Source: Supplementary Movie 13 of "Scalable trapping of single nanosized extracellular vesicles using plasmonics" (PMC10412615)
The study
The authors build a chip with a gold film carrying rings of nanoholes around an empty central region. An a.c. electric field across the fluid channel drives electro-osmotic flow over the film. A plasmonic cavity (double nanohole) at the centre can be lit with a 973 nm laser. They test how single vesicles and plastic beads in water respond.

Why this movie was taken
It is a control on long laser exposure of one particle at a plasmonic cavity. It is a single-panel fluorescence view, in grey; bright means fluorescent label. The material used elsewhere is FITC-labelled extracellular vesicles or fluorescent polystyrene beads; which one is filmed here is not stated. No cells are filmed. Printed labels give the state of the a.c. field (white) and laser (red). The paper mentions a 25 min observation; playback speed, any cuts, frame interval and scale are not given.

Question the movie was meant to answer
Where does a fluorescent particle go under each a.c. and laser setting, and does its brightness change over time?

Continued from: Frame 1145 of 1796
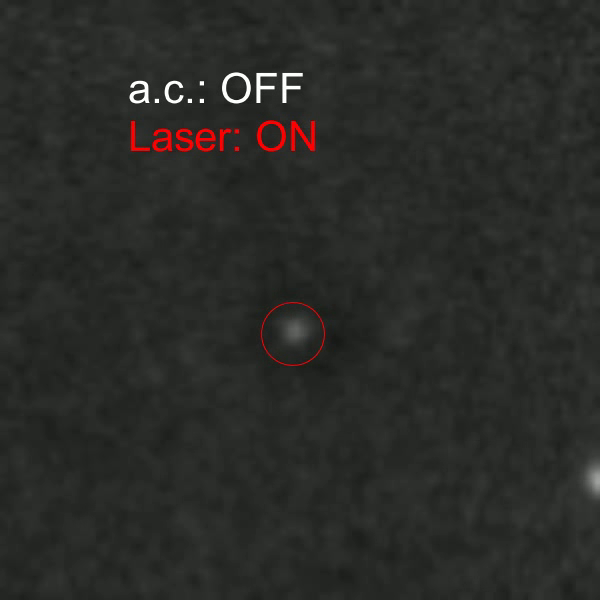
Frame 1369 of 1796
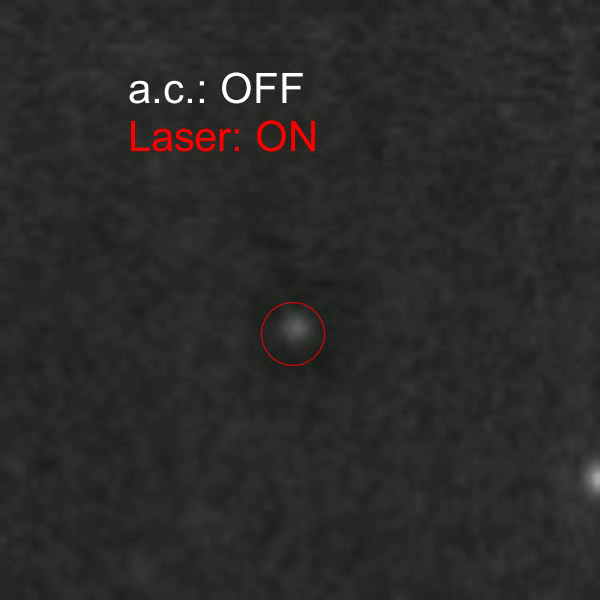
The particle remains held at the cavity under the laser alone, and the system has not lastingly changed since the third dark period. The excitation light has levelled off, so the brightness comparison postponed in the last note is now possible. Early in the interval the held particle dims by about a third for two views while the stuck particle and background do not, then recovers fully; lost dye would not return, so a brief change in height or emission is likelier. Otherwise it shows no steady decline, so neither continuing bleaching nor a progressive leak of most of the label is apparent.

Its slow displacement is only a few hundredths of its spot width, in the same direction as that of the stuck particle, so stage drift can explain it. Its rapid jitter, about a twentieth of its spot width, does not follow the stuck particle and is about twice the position error expected from background noise alone. That could be confined Brownian motion, but photon noise on so faint a spot adds to it, so adhesion to the gold remains possible until the laser is turned off.

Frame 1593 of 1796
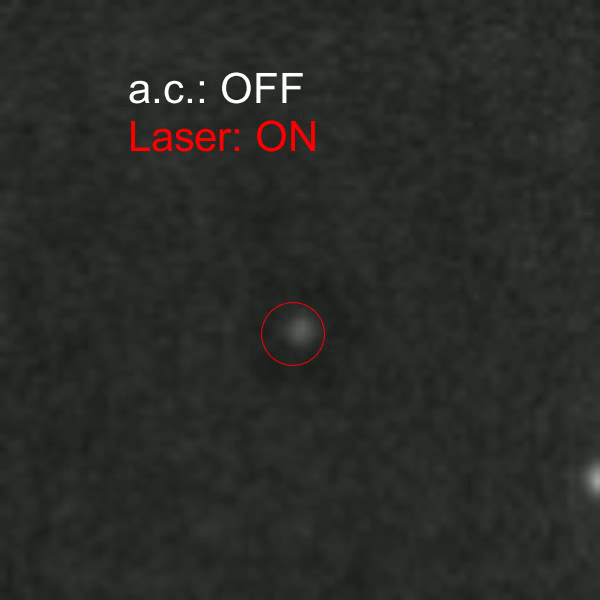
The particle is still held at the cavity under the laser alone, and the system has not clearly changed. It jitters within the marked site, and the interval happens to end during one of its brief excursions, of about a seventh of its spot width. Beneath the jitter it creeps by only a few hundredths of its spot width, and the stuck particle at the margin appears to creep by about as much in the same direction, so slow stage drift probably carries both along with the chip. The excursions are not shared by the stuck particle and need another cause: Brownian jitter in an optical well, a loose tether, or noise, which displaces the fainter spot more. The stuck particle is also increasingly cut off by the edge, so it is a poor reference for sideways position. Adhesion to the gold therefore remains possible.

The held particle's fluorescence rises and falls slightly without a trend. There is still no sign of progressive bleaching or, if this is a vesicle, of a leak releasing most of its label.

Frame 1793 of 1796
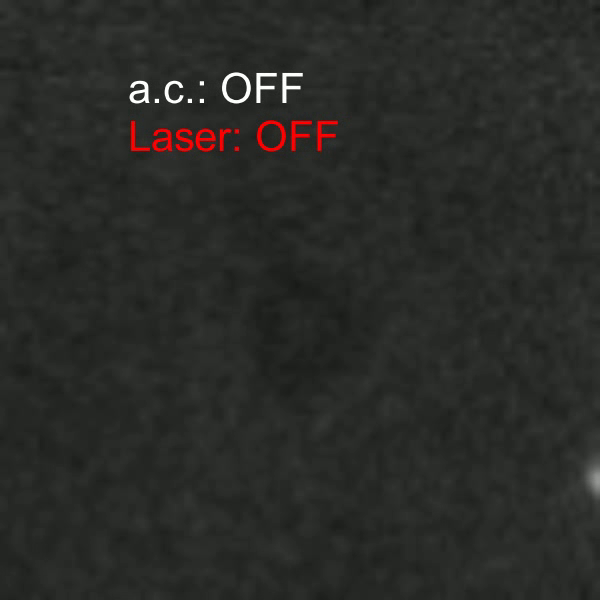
The particle escapes from the cavity as soon as the 973 nm laser is turned off, the test the earlier notes were waiting for. It sits in the marked site to the last view labelled laser on, appears elongated there in the first view labelled off, and is already outside in the next. It then wanders on the side facing the stuck particle, curves around the site and can be followed for roughly 60 frames while it becomes fainter and more blurred, until none is visible. Its typical displacement between views is about ten times its jitter in the trap, and its direction keeps changing without a.c. flow. That fits Brownian diffusion, and the fading fits movement out of focus.

Lasting adhesion to the gold can therefore be rejected. The hold depended on laser light, most likely through the optical gradient force, although light-driven heating effects could contribute. The stuck particle stays bright and in place, so neither lost excitation nor stage drift explains the disappearance. The released particle still fluoresced outside the trap, so bleaching did not empty the site. If it is a vesicle, it left without gross loss of label; its integrity remains untested.

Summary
Electro-osmotic flow delivers a particle and localized light then retains it. With only the a.c. field on, a dim, out-of-focus particle beside the central cavity sharpened and reached it by about frame 49, probably carried by flow converging from the nanohole rings; the laser came on at about 61. Around frame 120, shortly before the a.c. label went off (about 137), the particle's spot narrowed and jittered less, probably because the flow had been agitating it. It then stayed under the 973 nm laser alone, including across a black cut labelled 25 min (about frame 802). The dye went dark three times when its excitation light was switched off (about frames 967–984, 997–1011 and 1099–1140), and each time the particle reappeared in the marked site. When the laser went off (about frame 1682), the particle left within a few frames, wandered with changing direction for about 60 frames and faded from view, as expected if Brownian motion took over. The hold therefore depended on the laser, most likely through the optical gradient force at the double nanohole, with heating effects possible. A brighter particle at the margin, probably stuck to the gold, moved only with slow drift of the chip. Real times other than the labelled wait are unknown.

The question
The movie answers the position question clearly for this one particle. It goes to the cavity with a.c. alone (by frame 49), stays with both on (61 to about 137), stays with laser alone (to 1681) and leaves with both off (from 1684). Identity across the cut and dark periods is inferred, though no inward flow was available to bring a replacement.

The brightness question is answered partly. Outside the switched dark periods, the particle shows flicker and brief dips but no sustained decline: its mean brightness is the same before and after the 25 min cut, and any change over the whole laser-only footage is no more than about 5%, which the slow drift could explain. Large dye loss is unlikely; small loss would be hidden in noise. Whether excitation stayed on during the cut is unknown, so resistance to bleaching is untested.

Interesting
The held particle left after long contact with, or closeness to, the gold, while the one at the margin stayed fixed to the chip. Particles may differ in surface proteins, charge or aggregation; alternatively, the local gold differs. The contrast is clear but its cause is a guess from two particles. Release could be compared across many particles on passivated and bare gold, with zeta potential measured for each batch.

The stuck particle is consistently much brighter than the held one. If these are vesicles, it could carry more label, be larger or be a cluster; focus could also contribute. The difference is certain, its meaning is not. Single-particle sizing and calibrated dye counting would test this.

The particle's fluorescence persisted after long illumination. If it is a vesicle, gross rupture is unlikely, but retained membrane or protein dye could hide leakage (low confidence about integrity). A vesicle carrying separate membrane and lumen dyes, followed by an uptake assay after release, would test this.

